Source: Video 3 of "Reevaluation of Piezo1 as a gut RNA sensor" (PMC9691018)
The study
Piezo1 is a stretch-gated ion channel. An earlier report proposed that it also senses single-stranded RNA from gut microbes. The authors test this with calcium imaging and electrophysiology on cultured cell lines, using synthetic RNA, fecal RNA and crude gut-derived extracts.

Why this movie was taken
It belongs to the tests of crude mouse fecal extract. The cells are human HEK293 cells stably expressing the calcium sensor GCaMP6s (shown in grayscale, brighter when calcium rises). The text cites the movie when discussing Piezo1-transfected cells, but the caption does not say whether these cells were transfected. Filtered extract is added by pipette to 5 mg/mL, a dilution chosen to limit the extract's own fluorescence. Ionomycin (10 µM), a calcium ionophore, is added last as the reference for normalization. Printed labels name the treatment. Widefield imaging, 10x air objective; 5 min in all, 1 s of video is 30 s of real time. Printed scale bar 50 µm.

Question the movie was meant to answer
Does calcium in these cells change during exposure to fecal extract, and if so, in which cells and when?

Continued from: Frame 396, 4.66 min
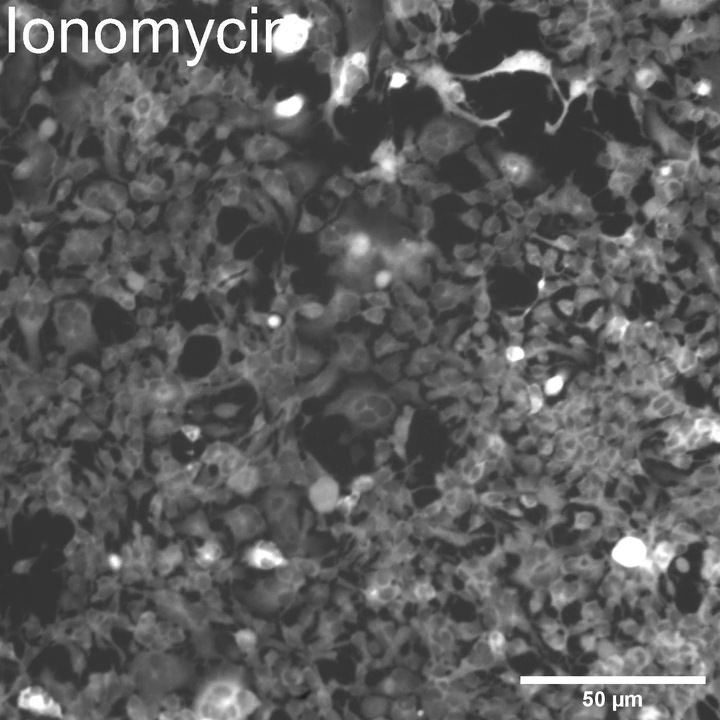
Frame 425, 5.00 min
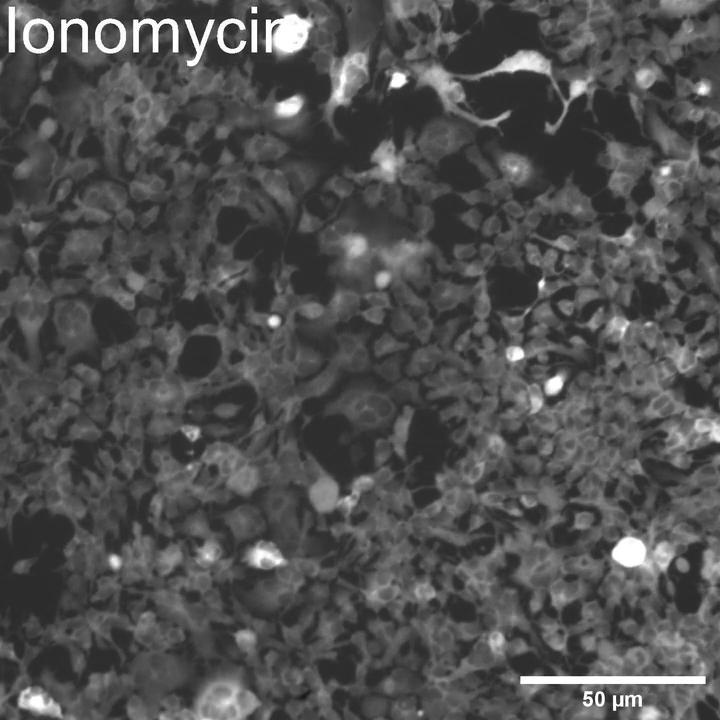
Ionomycin continues to hold calcium high across the HEK293 layer, with no new transients, while the signal sags by about an eighth over these last 20 s. This dimming affects nearly all cells together, without the cell-by-cell order that marked recovery from the extract. It could reflect bleaching or a slow calcium decline. The white rounded cell at lower right does not swell; its outline turns smooth only because the neighbouring process dims. Cells retain dimmer nuclei within brighter rims, so widespread sensor loss through ruptured membranes is not evident.

This plateau gives a usable reference for most cells, though not for those beyond the display range. Against it, the extract response was strong, reaching most of the ionomycin level in a typical cell as displayed, but delayed, staggered and largely reversible, with scattered later spikes. That pattern fits receptor-driven store release, but this movie alone cannot exclude Piezo1. Separating them would require comparing cells with and without Piezo1, and blocking Gq signalling or emptying the stores.

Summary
HEK293 cells keep cytosolic calcium low with pumps, so entry through channels or release from the ER produces a transient that GCaMP6s reports. For the first minute the layer is dark and quiet. Extract is evident by 1.05 min, but at first it adds only its own diffuse fluorescence. Scattered cells begin to rise near 1.5 min. Recruitment accelerates by 1.76 min and reaches about two thirds of the cells by 2.11 min, with a loose left-to-right trend and much overlap. Neighbours start closer together than that trend explains, which fits local ATP relay, gap junctions (native in HEK293, PMC11346430) or shared local conditions. A typical first response lasts about half a minute, and recovery follows the order of onset. It is well advanced by 3.03 min. Scattered, asynchronous transients of 15 to 30 s then continue until just before ionomycin at about 3.9 min.

Ionomycin raises calcium in nearly every sensor-bearing cell within seconds, revealing a nearly confluent layer. The signal crests near 4.2 to 4.3 min and sags slowly to 5.00 min. The contrast suggests that extract triggers limited responses that each cell clears with its own pumps, probably by receptor-driven store release, whereas ionomycin's leak outpaces clearance.

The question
Yes, calcium changes during extract exposure, and the movie shows this clearly. Separate cell bodies and processes brighten while gaps stay dark (1.76 and 2.11 min), then fade cell by cell (2.42 to 3.03 min). This excludes extract glow as the main explanation. About 95% of the cells that ionomycin reveals had risen at some point during the extract, against about 6% of cell-free gaps measured the same way. Small rises hidden under the extract glow near 1.1 min cannot be excluded. A bright cluster at lower left drifts in out of focus, settles and is swept away at ionomycin addition, so it is not part of the response.

The companion movie with dietary extract shows a similar widespread, transient rise, starting within about 10 s of addition. A response of this kind is therefore not unique to fecal material.

The mechanism is not answered: there is no vehicle control here, transfection is unstated, and neither RNA nor Piezo1 is tested.

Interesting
1. Several of the brightest cells respond late. The oval cell near the top rises just before 2.6 min, a compact cell in the right-hand patch near 2.2 min, and the spread cell (the star-shaped figure's upper branch) only after about 3 min, while the typical cell starts near 2.0 min. Across the layer the brightest tenth in ionomycin starts roughly 15 to 20 s later than the rest, so high sensor may buffer calcium and delay the rise. The rule is loose: the rounded cell at lower right is bright yet starts near 1.9 min. Local cell spacing barely predicts latency, which weakens having fewer neighbours as the explanation. Confidence is moderate; test latency against independently measured sensor level.

2. Transients continue after the first wave, sometimes in neighbouring sequence, and about a tenth of cells show two separate peaks. This could mean IP3-driven oscillations or ATP relay. The activity is clear, but its cause is not. Test apyrase, P2Y and gap-junction blockers, Gq inhibition and store depletion under steady perfusion.

3. Two cells near the centre are far larger and flatter than their neighbours, and each seems to contain several nuclei. Both respond to extract: the upper one from about 1.6 min, among the earliest tenth, and recovered by 2.42 min; the lower one across its whole body by about 1.9 min. They may be polyploid or fused. Confidence in the nuclei is low; stain DNA and membranes. The printed scale bar makes ordinary cells look under 10 µm across, small for HEK293, so sizes are best read relative to neighbours.

